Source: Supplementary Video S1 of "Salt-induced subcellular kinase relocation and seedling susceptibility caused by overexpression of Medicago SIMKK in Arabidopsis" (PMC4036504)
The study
The authors ask where the alfalfa (Medicago sativa) kinase SIMKK, and SIMK, the MAP kinase it activates, are located in plant cells with and without salt stress. They also test what overexpressing SIMKK does in Arabidopsis.

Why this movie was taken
It follows tagged SIMKK in a living cell of an intact root. A non-dividing, elongating epidermal root cell of M. sativa was transiently transformed by gene gun with SIMKK–YFP (35S promoter) and observed the next day. The single green signal is SIMKK–YFP. The video is labelled "salt stress"; the matching figure gives 250 mM NaCl for 30 min. It is not stated exactly when salt was added relative to the first frame, and no untreated cell is shown alongside. Single panel, 100 frames covering 15 s (about 0.15 s per frame if evenly spaced), played 2.4 times faster than real time. No clock or scale bar is printed; which of the paper's microscopes was used is not stated.

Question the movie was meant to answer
Where is SIMKK–YFP in a salt-treated root cell, and does the labelled material move or change over seconds?

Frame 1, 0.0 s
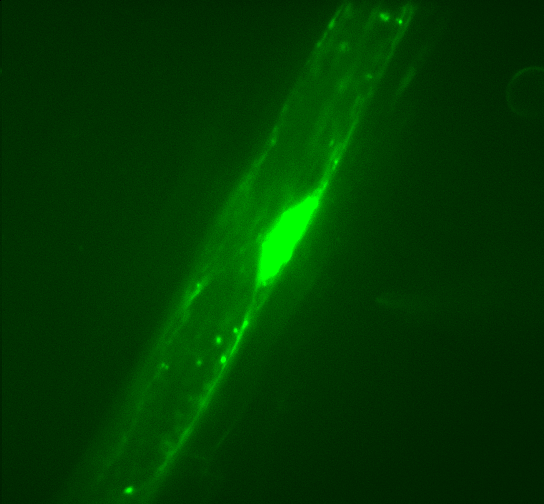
This elongating root epidermal cell is mostly central vacuole, with its cytoplasm confined to a thin layer along the wall and to strands around and across the vacuole. In such cells, actin and myosin normally drive organelles through these narrow lanes at up to several micrometres per second, so 15 s is enough to see traffic, though too short for much new protein synthesis. SIMKK is a MAP kinase kinase: when salt stress activates it, it phosphorylates SIMK, so its location affects where the signal can be passed on. The movie asks whether SIMKK–YFP sits in fixed pools or on mobile structures.

At this moment SIMKK–YFP is concentrated in a spindle-shaped body against one side wall, most likely the nucleus with some surrounding cytoplasm; its saturated signal hides internal detail and small changes. Weaker label traces the cortical cytoplasm, where plasma membrane cannot be separated from the adjacent cytosol, and the dim interior fits a vacuole that largely excludes the protein. Discrete bright spots lie along these cytoplasmic lanes and between them. They could be endosomes or other vesicles, or clusters caused by 35S overexpression. Without an untreated cell, this pattern cannot be attributed to salt, and one frame cannot show whether the spots move.

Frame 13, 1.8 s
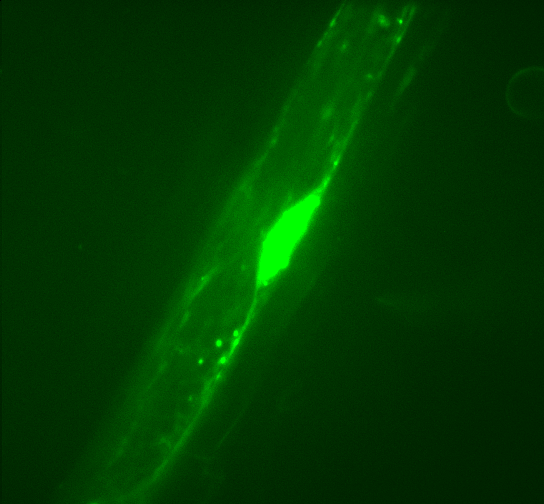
SIMKK–YFP turns out to be on mobile as well as stationary structures, so part of the labelled material is being carried through the cytoplasm. One bright body far from the nucleus, beyond the cluster of spots, travels obliquely out of view, fast for about 0.6 s and then more slowly, covering more than a third of the nuclear body's length. In the cortical lane just beyond the nucleus, another runs away from the nucleus by about a quarter of that length in the first 0.3 s, then appears to slow beside slower spots, where overlap makes it hard to follow. A pair of faint spots creeps across the vacuole toward the cluster several times more slowly. On the nucleus's other side, a diffuse patch drifts toward it.

Several neighbouring spots barely shift and the nuclear body holds its position, so whole-cell drift cannot explain this. Sustained, directed runs also argue against diffusion alone. Myosin-driven transport along actin, or cytoplasm streaming with it, is the likely cause; the slow spots may be tethered or off the tracks. Mobility does not distinguish vesicles from carried protein clusters, and it shows that the cell remains active in salt, not that salt caused the movement.

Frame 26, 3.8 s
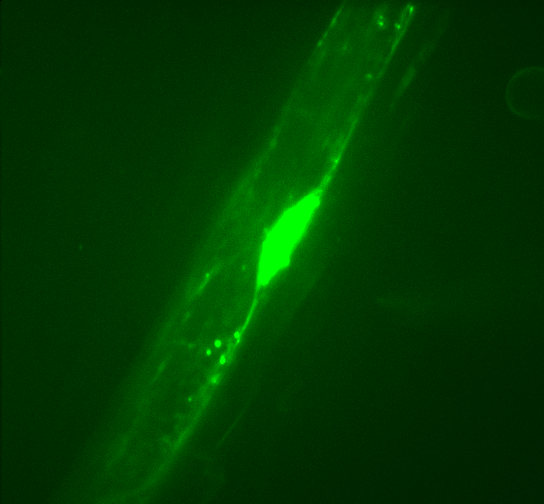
SIMKK–YFP bodies behave as stop-and-go cargo: a body can switch between rest and transport within a second. In the cluster beyond the nucleus, one spot stays put until about 2.1 s, moves toward its brighter neighbour by roughly an eighth of the nuclear body's length, then nearly halts from about 3.2 s, still separate. Most neighbours hardly move, so local streaming is not sweeping the whole group along. The body probably engages an actin track briefly, then detaches or is tethered; a slow eddy or short strand movement could look similar. Approach alone is no evidence of vesicle fusion.

On the nucleus's other side, near the edge of view, one body runs along the cortical strand away from the nucleus until about 2.6 s, pauses for roughly a second, then moves on. As it passes, a neighbour on a parallel lane shifts the opposite way, toward the nucleus, by about a tenth of the nuclear body's length, so adjacent lanes carry traffic both ways. The diffuse patch that had been drifting toward the nucleus fades by about 3 s, probably leaving focus, although dispersal is possible. The saturated nuclear body keeps its place and outline, so there is no visible sign of large-scale SIMKK relocation during these two seconds.

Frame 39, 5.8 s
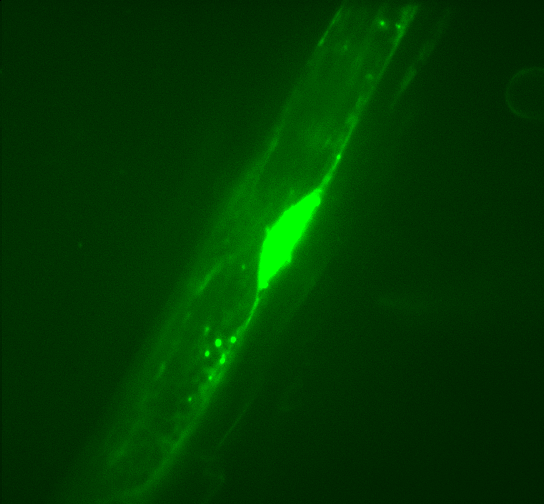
Individual SIMKK–YFP bodies change both speed and direction, as expected of cargo moving through a branched cytoplasmic network. A small body on a thin strand crossing the vacuole creeps toward the stationary cluster until about 5.5 s, then turns toward the nucleus and covers about one seventh of the nuclear body's length in 0.3 s, several times its earlier speed. It is drawn out into a streak along that path partway through, so this is one body accelerating rather than a replacement. It may have switched to another actin track, though strand movement could also carry it. A brighter neighbour shifts slightly off the cortical lane between 4.4 and 4.8 s, then stops, while the others hold still.

On the nucleus's other side, a diffuse patch again drifts toward the nucleus from about 4.4 s. This is probably out-of-focus cytoplasm or a labelled body, so the earlier patch need not have dispersed. Traffic therefore runs both toward and away from the nucleus, while the nuclear pool shows no visible redistribution.

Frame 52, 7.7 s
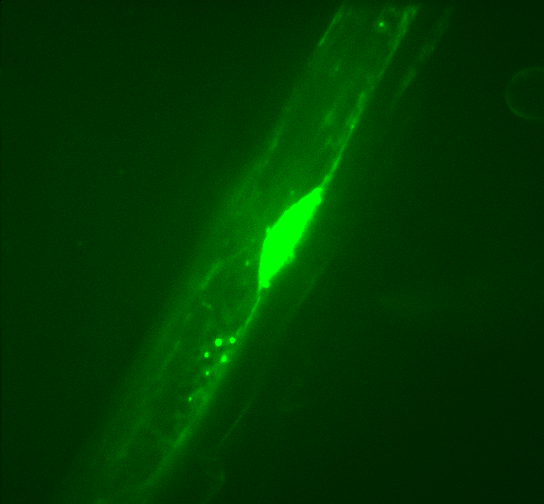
SIMKK–YFP bodies again travel in opposite directions on the same side of the nucleus, so bulk flow in a single direction cannot carry all of them. In the cortical strand, what is probably one spot rests until about 6.1 s, moves away from the nucleus by 6.7 s, pauses, then jumps again between 7.1 and 7.4 s and stops. It covers about a third of the nuclear body's length in all. On the vacuole side of it, a diffuse patch drifts steadily toward the nucleus from 6.1 s, with a smaller spot following from 6.7 s. The patch tightens around 7.1 s, which favours a labelled body moving nearer focus. Opposing actin tracks or separate streaming lanes would explain this.

Beyond the nucleus, the body that left the cluster keeps running toward the nucleus, dimming as it goes, and halts in the vacuolar region at about 6.7 s, some two-fifths of the nuclear body's length from where it turned. It stays there as a short bar, perhaps two bodies side by side on a strand, so it is parked rather than lost. Most cluster neighbours barely move and are probably tethered or off-track. On the nuclear flank another body begins to inch toward the nucleus. The nuclear pool shows no visible redistribution.

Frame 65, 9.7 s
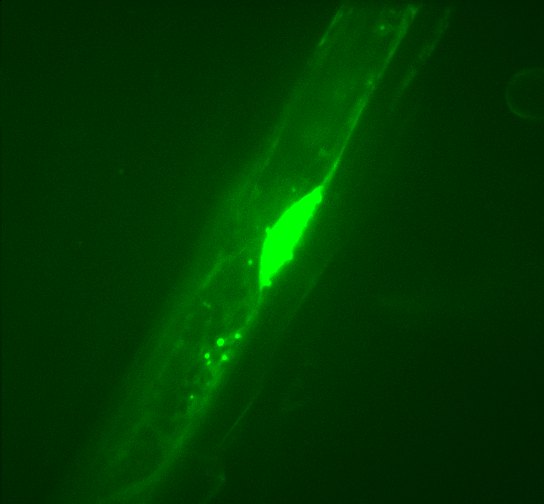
SIMKK–YFP cargo resumes directed transport after a pause, so stopping does not mean a body has left the transport system for good. In the cortical strand, what appears to be the same spot that halted at 7.4 s rests until about 8.0 s, then runs away from the nucleus until 9.1 s, covering about two-fifths of the nuclear body's length, and halts again. On the vacuole side of that strand, the diffuse patch keeps moving toward the nucleus until about 8.8 s before fading, and the smaller body behind it also fades, probably out of focus. A third, irregular body ahead of them, which had been at rest, starts toward the nucleus at about 8.3 s. Repeated runs with pauses fit myosin engaging and releasing actin, though intermittent streaming remains possible.

In the cluster, one spot moves toward a neighbour after 8.3 s and nearly stops beside it by 9.1 s, still separate, so the movie shows clustering but no fusion. Another creeps toward the nucleus. The cortical strand linking nucleus and cluster becomes much fainter, from remodelling or a change of focus. The nuclear pool keeps its outline.

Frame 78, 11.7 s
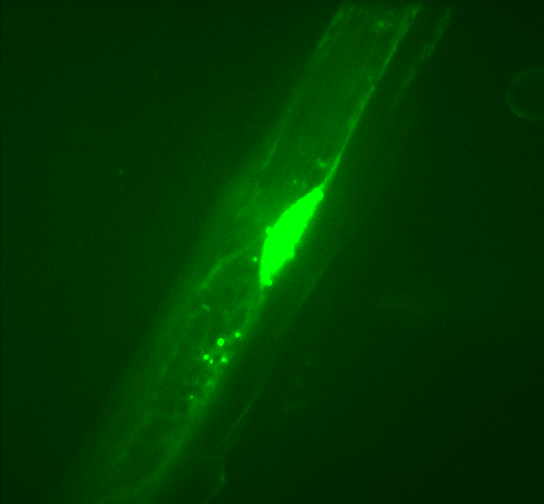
SIMKK–YFP bodies beside the nucleus keep moving in short, independent runs, so nearness to the nucleus neither traps them nor sets a common direction. On the vacuole side of the cortical strand, the irregular body that had recently left its resting place moves toward the nucleus by about a tenth of the nuclear body's length, then nearly stops after 10.3 s; it sharpens as it arrives, so it is probably coming into focus. A fainter neighbour rests until about 10.6 s, then moves a shorter distance the opposite way and is still by 11.4 s. On the nucleus's flank, another waits until about 10.6 s before creeping toward it, without visibly merging.

Such staggered starts fit separate engagements with actin better than a shared shift of the cytoplasm, though strand movement could contribute. The strand crossing the vacuole to the nucleus stands out about three times more strongly than at the start, while the cortical strand toward the cluster has faded into finer threads. Opposite changes in two strands fit a shifting focal plane as well as remodelling. The cluster makes only small adjustments, consistent with tethering, and the saturated nuclear pool shows no visible redistribution.

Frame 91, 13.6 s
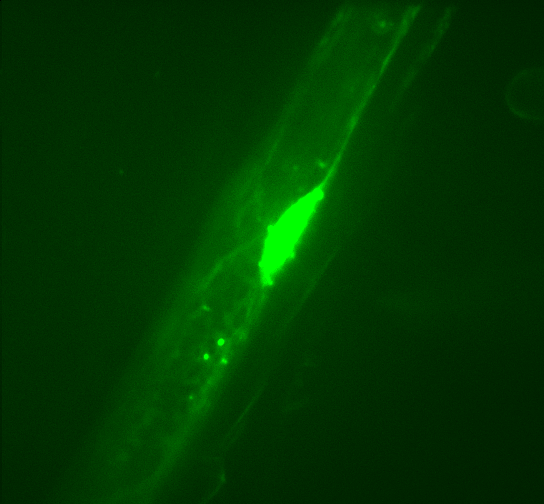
SIMKK–YFP bodies now close the gaps to their neighbours, giving the movie's first candidates for docking or fusion. On the nucleus's flank, the body that had been creeping inward keeps approaching, touches the saturated nuclear body by about 12.7–13.0 s, and stays as a small bump on its edge. It may have joined the perinuclear cytoplasm or simply lie over or under it; contact does not show SIMKK entering the nucleus.

In the cluster, a small spot closes on a brighter neighbour from 12.0 s. The pair looks elongated by 12.7–13.0 s and single and round by 13.6 s. The resulting spot is little larger than the brighter partner was alone, and the pair's combined signal falls rather than holding, so overlap in depth or loss of the smaller spot from focus is at least as likely as fusion, although saturation limits this test. Nearby, a spot held in place until 13.0 s turns diffuse, probably leaving focus, while the brightest spot stays fixed. On the nucleus's other side, a faint body drifts away from the nucleus, so there is no general movement toward it.

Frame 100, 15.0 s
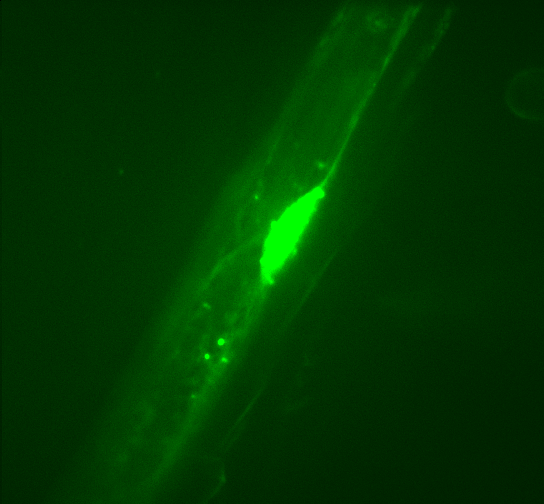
SIMKK–YFP cargo is still moving as the movie ends, now on a thin cytoplasmic strand on the vacuole side of the nucleus. A small body emerges faintly beside the nuclear edge at about 13.9 s, becomes distinct by 14.2 s, then moves along the strand away from the cluster by about a tenth of the nuclear body's length and almost stops by 14.8 s. It sharpens as it goes, so it is probably entering focus rather than gaining protein.

The body that reached the nuclear flank stays there as a flatter bump and shifts with the edge, suggesting it is held in or against the perinuclear cytoplasm. The cluster barely shifts and the apparently merged spot does not separate again, which keeps fusion possible without proving it.

Over 15 s, SIMKK–YFP thus occupies a persistent nuclear-region pool, peripheral cytoplasm and stop-and-go bodies. The midpoint of the pool's bright outline has crept away from the cluster by about 6% of its length since the start, while the cell walls hardly moved; slow nuclear movement, perinuclear cytoplasm shifting or changing focus could each do this. The movie shows no salt-induced relocation, nor whether the kinase is active.

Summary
In this highly vacuolated root cell, SIMKK–YFP occupies a dominant pool at the nucleus, the thin peripheral cytoplasm and discrete bodies carried through cytoplasmic lanes. From the first seconds, one body ran out of view while many neighbours hardly moved. Others ran and paused, notably at 2.1–3.2 s in the cluster beyond the nucleus and between 6.1 and 9.1 s along the cortical strand. One small body crept toward the cluster, turned at about 5.5 s, ran toward the nucleus for some two-fifths of the nuclear body's length and parked at 6.7 s. Bodies moved in opposite directions on the same side of the nucleus at 2–3 s and again at 6.1–7.7 s, and neighbours started independently around 10.6 s. Such behaviour probably reflects myosin engaging and releasing actin, with local streaming and strand movement as possible contributors. By about 13 s one body had reached the nuclear edge, and a cluster pair had become a single round spot by 13.6 s. One body was still travelling on a thin strand at 14.2–14.8 s. Throughout, the saturated nuclear-region pool persisted, its outline shifting by only a few per cent of its length, though saturation could hide modest exchange with the cytoplasm.

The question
The movie answers partly. It clearly shows SIMKK–YFP in a nuclear-region pool, peripheral cytoplasm and bright bodies (0.0 s onward), and shows that many bodies move within seconds while others stay nearly still (compare 0.0, 3.8, 7.7 and 11.7 s). The nuclear-region pool persists to 15.0 s without visible large-scale redistribution. It cannot separate plasma membrane from adjacent cytosol, nuclear interior from perinuclear cytoplasm, or vesicles from protein clusters. Nor can it tell whether salt produced this pattern: there is no untreated cell, salt timing is unstated, and relocation may have finished beforehand. Kinase activity is not reported.

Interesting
First, a body reaches the nuclear edge by about 13 s and remains as a bump to 15.0 s. It might be docked in perinuclear cytoplasm. I am fairly confident of apparent contact, but not of docking. Fast confocal stacks with a nuclear-envelope marker would test this.

Second, several bodies stay clustered beyond the nucleus while others travel, and two appear to merge by 13.6 s. The cluster could be a tethering or fusion site, or an overexpression aggregate. Clustering is clear; fusion is doubtful, because the resulting spot is little larger than the brighter partner alone. Native-promoter expression, endosome markers, three-dimensional tracking and actin disruption with latrunculin B would help separate these.

Third, the cytoplasmic strand joining the nucleus to the opposite cortex stands out about three times more strongly at 11.7–15.0 s than at 0.0 s, while the cortical strand from the nucleus to the cluster fades from about 6 to 10 s. Strands may be reorganising, perhaps supporting nuclear position and traffic, but a focus change is the simpler reading, since part of the cell's far wall also loses sharpness. Volumetric imaging with an actin marker, before and after salt, would decide.

